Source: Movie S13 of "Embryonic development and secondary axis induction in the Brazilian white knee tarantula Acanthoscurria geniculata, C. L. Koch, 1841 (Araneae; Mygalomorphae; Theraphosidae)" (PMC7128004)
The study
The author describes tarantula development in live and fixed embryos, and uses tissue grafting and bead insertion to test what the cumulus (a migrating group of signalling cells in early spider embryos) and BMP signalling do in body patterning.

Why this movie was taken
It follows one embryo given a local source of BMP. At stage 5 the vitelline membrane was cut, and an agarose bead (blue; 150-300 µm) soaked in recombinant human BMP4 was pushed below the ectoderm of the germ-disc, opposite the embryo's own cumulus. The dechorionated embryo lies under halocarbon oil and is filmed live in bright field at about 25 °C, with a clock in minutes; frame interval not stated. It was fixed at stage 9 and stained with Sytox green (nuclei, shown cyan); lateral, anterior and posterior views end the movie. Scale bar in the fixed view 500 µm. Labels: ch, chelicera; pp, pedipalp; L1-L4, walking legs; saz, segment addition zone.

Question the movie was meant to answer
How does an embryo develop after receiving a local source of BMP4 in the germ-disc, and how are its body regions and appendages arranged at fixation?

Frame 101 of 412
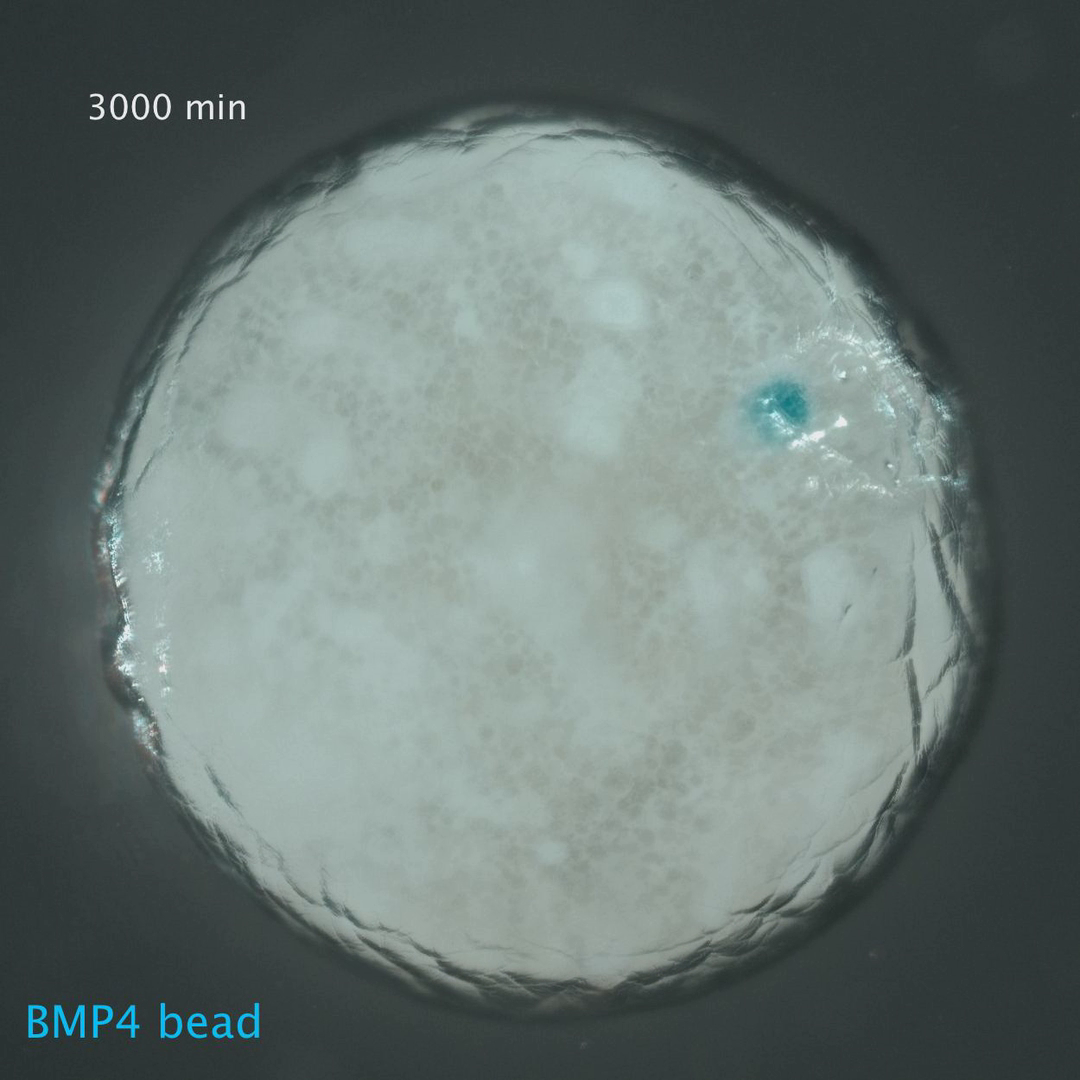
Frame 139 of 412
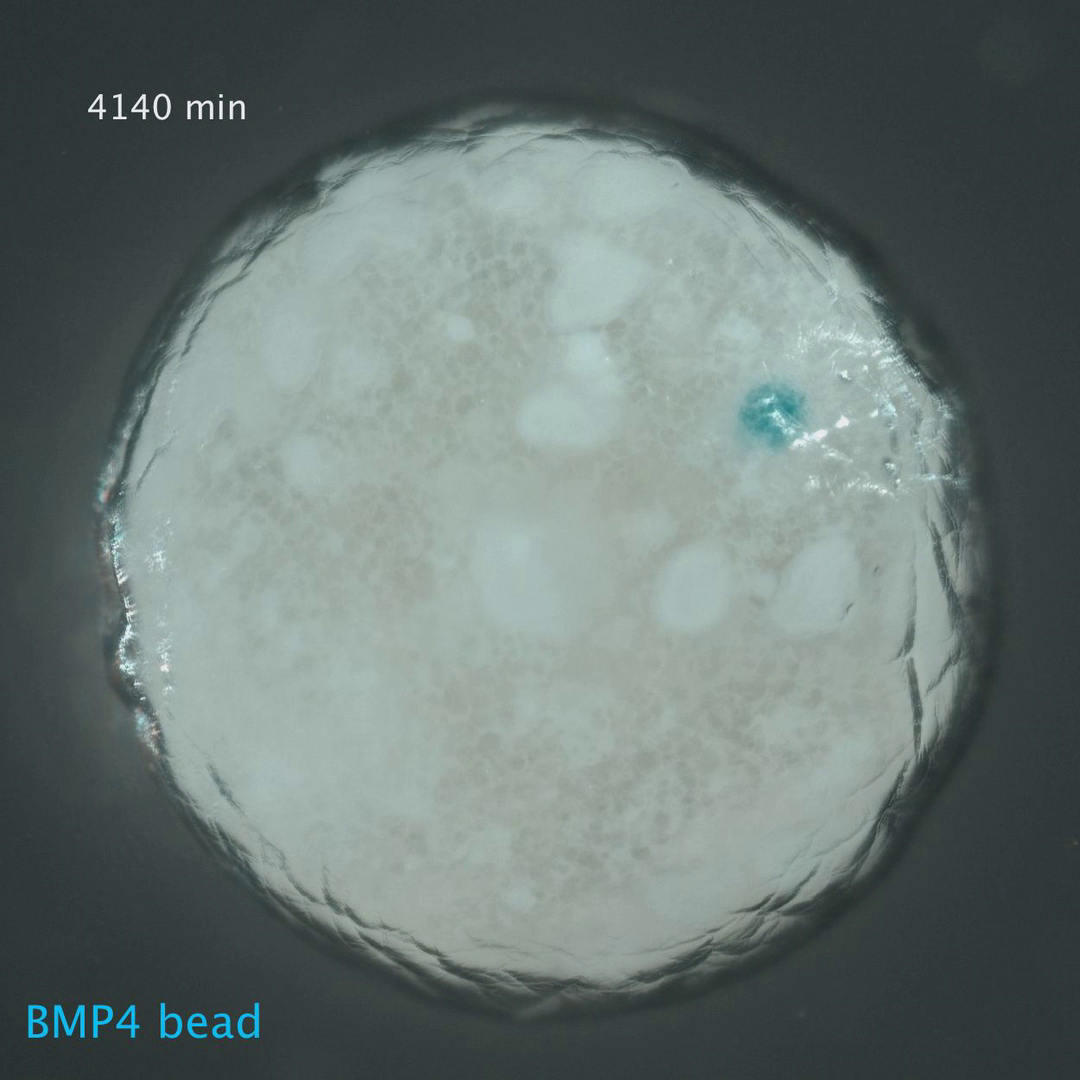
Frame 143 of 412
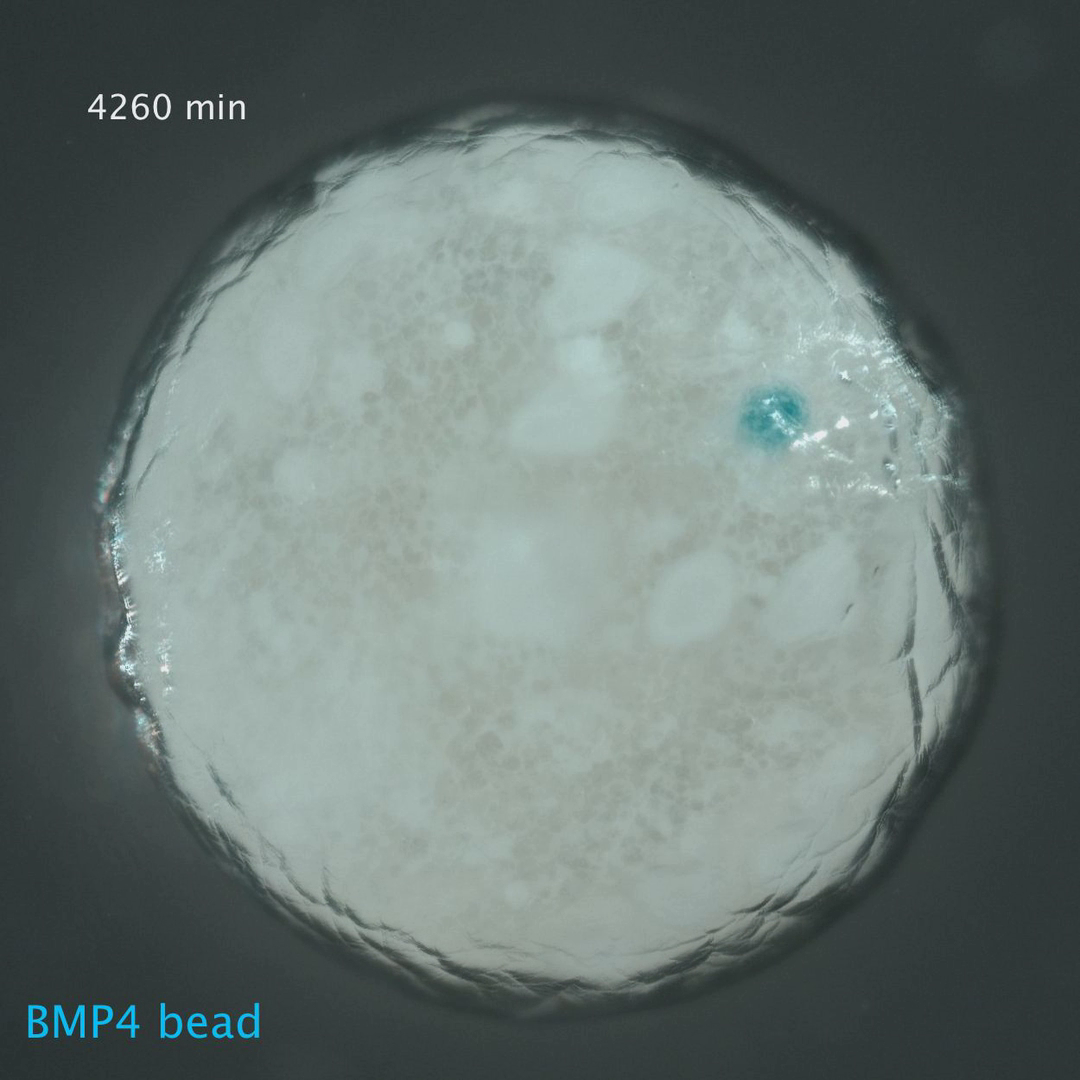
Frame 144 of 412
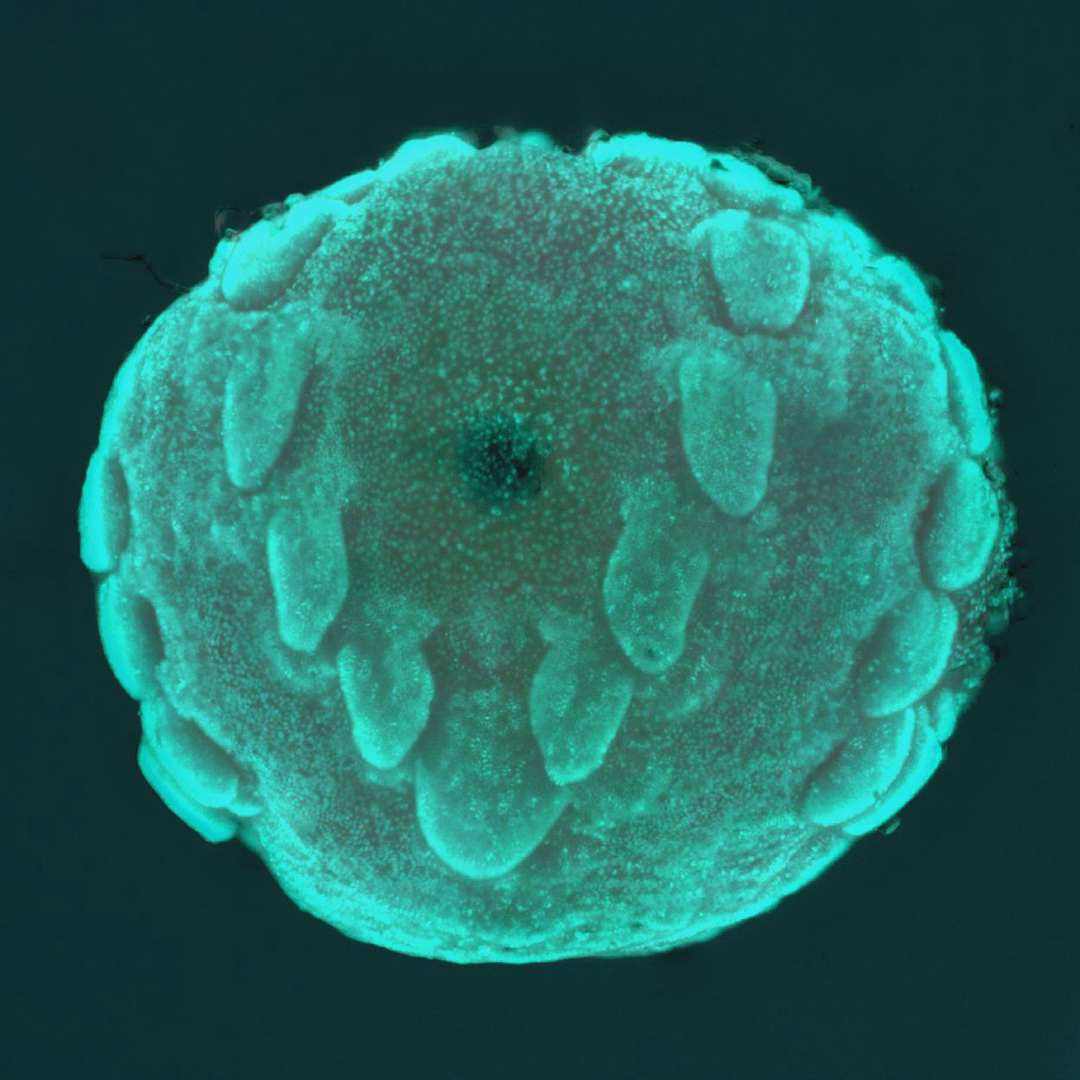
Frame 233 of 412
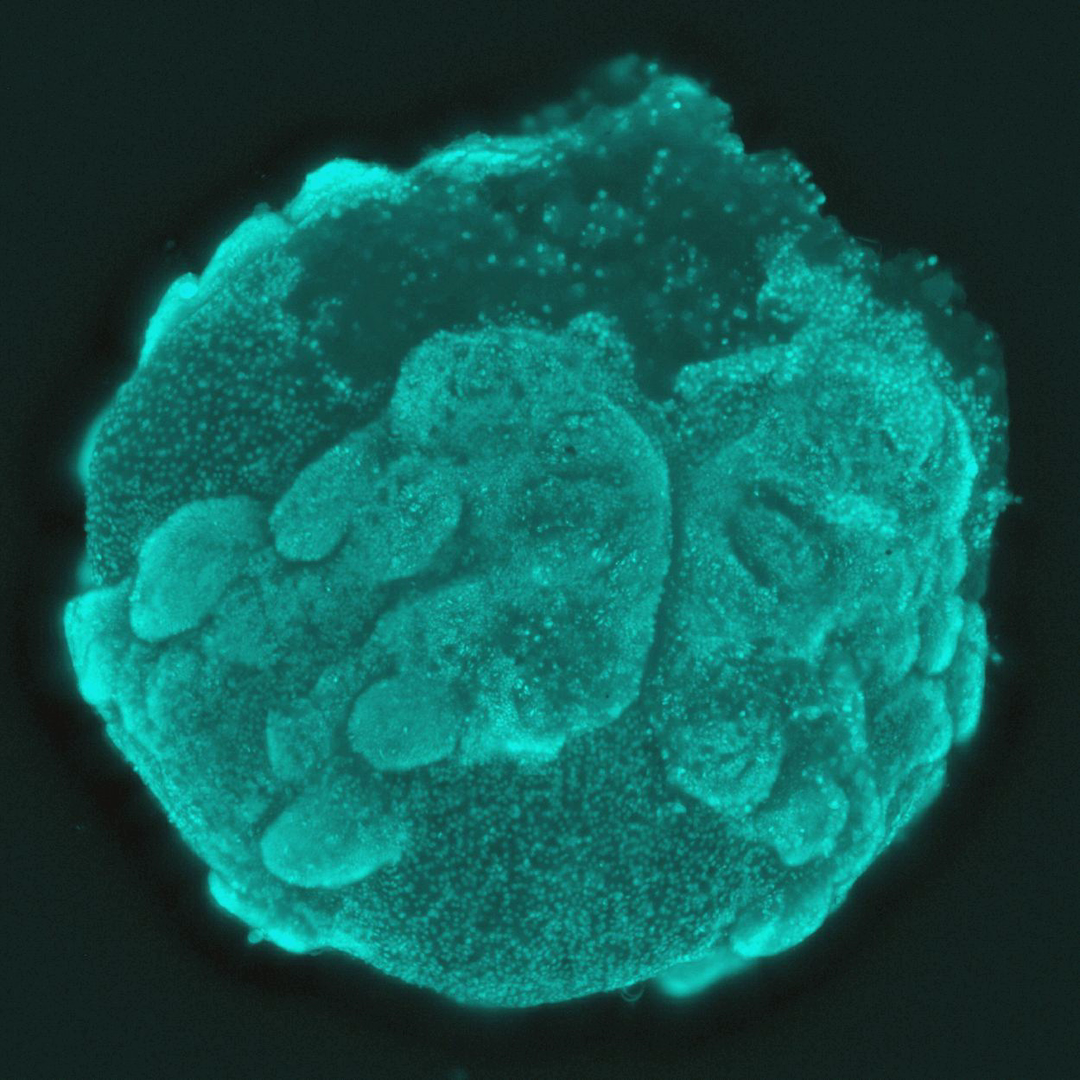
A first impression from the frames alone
The ectopic dorsal field is not centred on the bead: it is a wedge that widens toward the heads and closes soon behind the bead. Seen: in the labelled lateral view the bead lies in the posterior part of the dotted field. The field runs forward out of view toward the heads, while behind the bead the facing limb rows converge steadily from pedipalps to L3 and meet at L4. The rows are furthest apart ahead of the bead, not at its level. Inference: simple diffusion from a fixed source in uniform tissue would give a field widest around the bead. The wedge suggests unequal competence along the head-tail axis, an opening that spreads to the disc rim as in native opening, or tissue stretched away from the bead afterwards.

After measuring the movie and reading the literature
Dorsal patch lies mostly ahead of BMP bead
In a tarantula embryo given a bead of the signal BMP4, the patch of extra back tissue ends up mostly on the head side of the bead but narrows again between the heads, and because the nearby tissue stretches for days afterwards its final shape does not show how far the signal reached.

A BMP4 bead pushed under the tarantula germ-disc makes a second dorsal field and splits the front of the embryo into twins. The first reader noted that the field is not centred on the bead and called it a wedge opening toward the heads. The offset is real in this embryo; the wedge is not.

The outlined field is only about 13% wider ahead of the bead than at it, and the anterior view shows it closing again, from about 1,014 um at the pedipalps to about 69 um between the touching heads. Its rounded front in the lateral view is only where it passes out of sight. The shape is a teardrop. The bead lies well back in it: about 1,054 um of field ahead in view, 374 um behind. Facing limb rows close from 1,044 um at the pedipalps to 294 um at L3 and a fused L4.

In the published panels the bead is also behind the centre, 3 of 3 (0.87, 0.74, 0.64 of the way back). With this movie that is 4 of 4 views, at least 3 embryos, chosen by the author. Those fields narrow toward the head or are widest about at the bead, so forward widening is not general.

The reader rightly doubted that the final shape records simple diffusion in still tissue. In the live movie, distances from bead to surface texture grew in 50 of 54 checked tracks, and 20 hand-picked tracks fit a 2.2-fold stretch along the head-tail axis, with no clear narrowing across it. Near the bead, much of the early change was the bead's own movement. The texture may include yolk, no control embryo was measured, and this is one embryo.

Crucially, this stretch lies on the tail side. By itself it would lengthen the rear of the field and make the bead look too far forward, so it does not explain the offset. Tissue ahead of the bead is outside the live view. Opening toward the nearby rim, bead slippage, unequal competence and one-sided leakage stay untested; slippage would push the offset the wrong way.

The source already draws most of this: pMad as a broad area around the bead, then a round patch becoming a spindle and a teardrop during germ-band formation. Convergence behind is ordinary partial twinning with a shared posterior, also seen in cumulus grafts with fused L4 and ablated Parasteatoda. What is left is a measured offset that differs from the paper's near-centred scheme and is not remarked on in the passages read.

Verdict: modest, cause unknown. Following labelled nuclei over the bead from stage 5 to 8, with pMad in siblings, would settle it.

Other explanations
1. Field opened toward, or started nearer to, the disc rim (about 35% for the offset): beads were put at the rim and native opening starts when the cumulus reaches the rim. By eye and unquantified, the Fig. 9g stain may be heavier on one side of the bead. Against a lasting open wedge: heads abut with a groove of about 69 um and Fig. 9 fields are closed in front. 
2. Bead slips relative to the overlying cells (about 20%): the bead made little net movement while tissue flowed tailward. Direction speaks against it: tissue sliding tailward past the bead should leave the bead nearer the front, not the rear. 
3. Unequal competence along the axis (about 15%): untested. Ectopic central opening in ptc RNAi in another spider shows that central tissue can respond. 
4. Uneven leak, or BMP held at the cut (about 10%): untested; the bead lies under a glinting cut and moved about 200 um out and largely back. 
5. Perspective or drawn outline (artefact): explains the rounded top in frame 182, not the off-centre bead or limb-row convergence, which survive sphere correction. 
Remaining about 20%: mixed or unknown, including stretch ahead of the bead.

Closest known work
PMC7128004 (the source, opened) is nearest: it shows this embryo, outlined fields, fused L4 and the patch-to-teardrop scheme. Left as new: only the numbers, i.e. the bead's position in the field (0.64-0.87 back in 4 views) and the 2.2x stretch in one embryo. PMC7128006 (opened): cumulus grafts in Hasarius give ectopic extraembryonic tissue and twin germ bands; laser-ablated Parasteatoda are duplicated from O1 forward with extraembryonic-like cells between. Same: dorsal-type tissue flanked by twin limb rows with a shared rear. Differs: no bead, no field-to-source offset. PMC5574703 (opened): native opening at the rim, ectopic central opening in ptc RNAi; no bead. PMC9574639 (opened): dorsal field expands after stage 6 as convergent extension forms the germ band; how it spreads is unknown; no bead. Holm 1952 known only through these papers.

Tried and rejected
Live limb-bud segmentation wandered between blobs and was dropped. A first 12-point texture track had minimum correlations down to 0.25 and was replaced by forward-backward checked tracks. Strain was fitted on 20 chosen tracks, not all 54; a fit to all was not run. Author-independent outline worked only at and just behind the bead. Automatic dots in the anterior view failed on the scale bar, replaced by hand-read points. pMad asymmetry in Fig. 9 not quantified (low resolution). S12 is a near-complete twin without a bead, so it gives no source position. S7 viewed for native opening only; S9 not viewed. No unmanipulated or BSA-bead movie was measured for the same stretch, so the stretch is not shown to be BMP-specific.

